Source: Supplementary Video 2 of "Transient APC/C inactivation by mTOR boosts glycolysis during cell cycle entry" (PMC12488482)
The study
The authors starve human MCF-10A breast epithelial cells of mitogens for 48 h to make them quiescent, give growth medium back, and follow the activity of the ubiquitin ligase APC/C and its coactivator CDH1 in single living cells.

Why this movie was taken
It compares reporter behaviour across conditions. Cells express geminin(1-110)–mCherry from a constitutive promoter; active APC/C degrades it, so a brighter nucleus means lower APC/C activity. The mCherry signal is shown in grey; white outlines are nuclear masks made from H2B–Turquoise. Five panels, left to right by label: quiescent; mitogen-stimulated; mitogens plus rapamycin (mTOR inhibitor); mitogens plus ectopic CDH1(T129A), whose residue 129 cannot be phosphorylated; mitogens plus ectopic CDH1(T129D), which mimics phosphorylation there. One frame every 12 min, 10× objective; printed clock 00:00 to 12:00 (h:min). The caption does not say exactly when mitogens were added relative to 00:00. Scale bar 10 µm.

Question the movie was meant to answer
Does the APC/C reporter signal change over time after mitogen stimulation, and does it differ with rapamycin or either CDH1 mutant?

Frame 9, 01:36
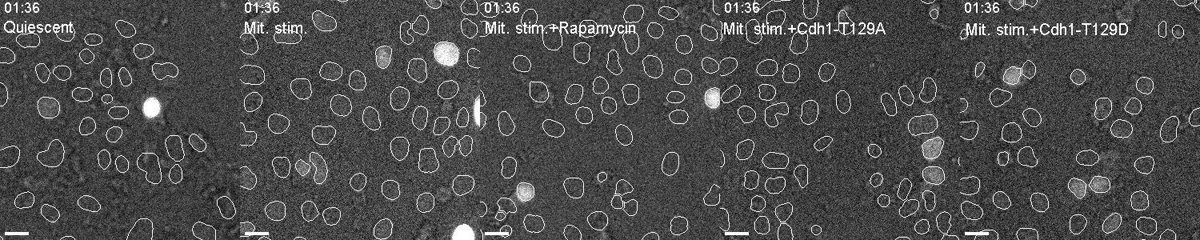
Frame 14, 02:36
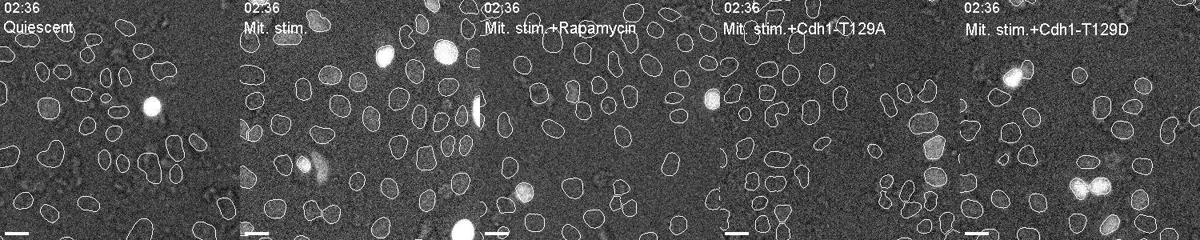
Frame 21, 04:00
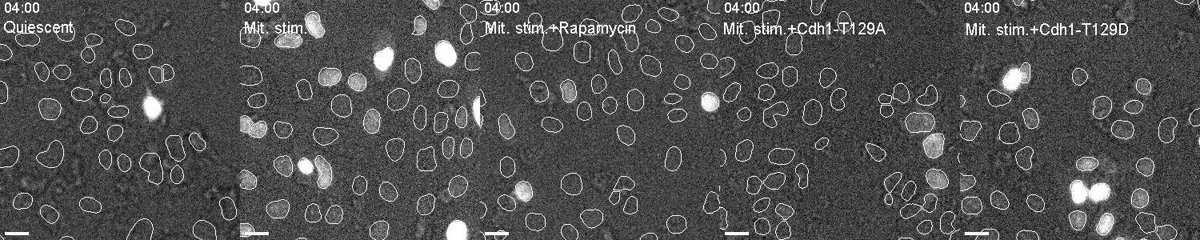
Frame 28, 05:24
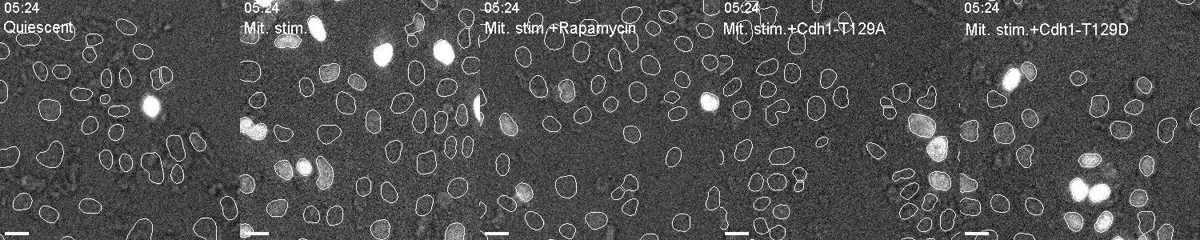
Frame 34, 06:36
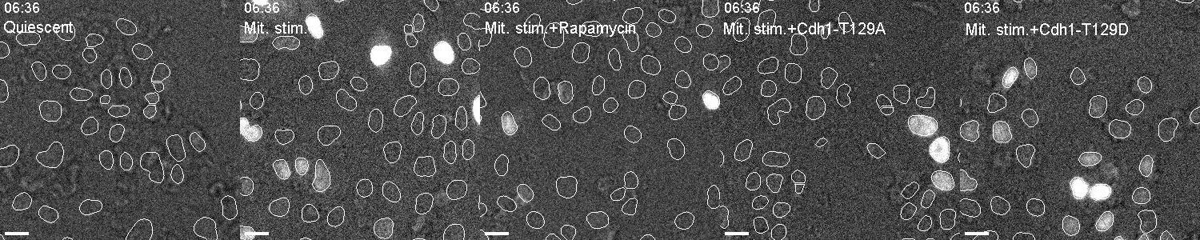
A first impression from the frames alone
The brightest phosphomimic cells regain APC/C activity without mitosis. Seen: the T129D cells that brighten earliest reach very high signal by about 02:24-04:00. All then lose most of it without dividing: the fourth riser from about 05:00, the first from about 06:00 and the pair from about 07:12. Inference: if T129 dephosphorylation alone ended the first wave, a phosphomimic should not reset. Reset may therefore come through endogenous CDH1, other phosphosites or changes in an APC/C inhibitor, or T129D may mimic the phosphate only partly.

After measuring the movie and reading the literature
Phosphomimic CDH1 cells reset normally, as already published
Cells given a phosphate-mimicking CDH1 light up and then dim again without dividing, much like cells without the mutant; the paper reports this and shows that the dimming is lost when the cells' own CDH1 is depleted.

First, what could not be tested. The movie has no marker for mutant level and no condition with endogenous CDH1 removed, so it cannot say why these cells reset. The other two videos contain no T129D cells.

What is seen. In the T129D field the first riser, the touching pair and the fourth riser brighten in the first hours and then dim: 4 of 4 fall below half of their displayed peak, at 07:24, 08:24-08:36 and 07:12, and 0 of 4 divide while dimming (every frame from 31 to 46). Three of the four saturate the display, so true peaks and onsets are hidden. Across the panel, 10 of 11 cells bright by about 06:00 end at or below about half of peak. One stays at 0.72 of its peak, one other cell is rising at the end, and the first riser brightens again after its low. So the reset is usual, not universal. Background is steady and three T129A nuclei stay bright to 12:00, which argues against bleaching or scaling.

What it means. The same pulse occurs with mitogens alone: 5 of 6 reliable tracks fall to half at 05:24-08:12 and the sixth at 11:36, as does the cell in Video 1. T129D cells behave like cells without the mutant. The likely reason, inferred from the paper's other data, is that they still contain wild-type CDH1. The mutant is a weak coactivator rather than a blocker: it binds APC/C about 0.65 as well and keeps some activity, at about 0.62 of the endogenous amount. Some bright cells may also be poorly transfected.

The paper already covers it. Its text says T129D does not affect the transient inactivation when wild-type CDH1 is present, citing this movie. Single-cell and median traces are plotted (ED 5m,n). The test the first reader proposed is there in essence: with endogenous CDH1 knocked down, the T129D median plateaus. A referee raised the same alternatives, and the rebuttal names endogenous CDH1 as the reason. PFKFB3 protein gives the same transient picture with T129D.

What speaks against a closed case. ED 5n has no curve for knockdown without T129D, and the knockdown is partial, so the plateau may partly reflect less CDH1 overall. EMI1 and other inhibitors were cleared for the pulse, but not in T129D cells. This leaves about 6% for another reset route.

Nearest paper: the source itself (opened). Nothing new remains beyond timings of individual cells. Real, ordinary and already published.

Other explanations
(1) The bright cells carry little or no T129D. Delivery is transient and there is no marker; cannot be excluded, perhaps 40% for any one cell, and compatible with the main explanation. The named cells were chosen for brightness, so they may not be typical. (2) T129D mimics phosphate only in part: supported by residual binding and activity in vitro; probably contributes (about 50%), not exclusive of the main explanation. (3) Other CDH1 phosphosites or an APC/C inhibitor end the pulse: about 10%. Knockdown of EMI1, cyclin A2, cyclin F or beta-TrCP left the pulse unchanged (ED 3f,g), but not in T129D cells; other phosphosites are untested in what I opened. (4) Bleaching, focus or display scaling: below 3%. (5) Mitotic degradation: below 3% for the four cells.

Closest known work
PMC12488482 (source, opened): same observation in the same movie, with single-cell and median plots and the proposed knockdown experiment; nothing is left as new except which individual cells fall and when. PMC4943722 (opened at passages): budding yeast CDH1 biosensor, redundant phosphosites and inhibitor Acm1; shares the idea that no single site controls CDH1, differs in organism, transition (G1/S) and lack of a phosphomimic pulse. PMC5983510 (abstract opening only): model of return to quiescence before CDH1 inactivation; different transition.

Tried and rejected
Outline-based tracking lost many frames. Intensity tracking failed for the first riser's neighbour, M bean, M leftpair (crosses the panel edge) and the early part of A1/A2; these are not used. M mid1 had no half fall in a check only because it dims by about 06:00 and then brightens again at 12:00. Automatic linking breaks some tracks at the panel edge or when cells touch. Bleaching, focus loss, mitosis and repeated frames were tested and rejected. A slower reset with T129D (half falls 07:12-08:36 in the four named cells against 05:24-08:12 in 5 of 6 mitogen tracks) is not claimed: clipping, few cells, one field each, and overlapping medians in ED 5n. Literature searches found no other T129D report.

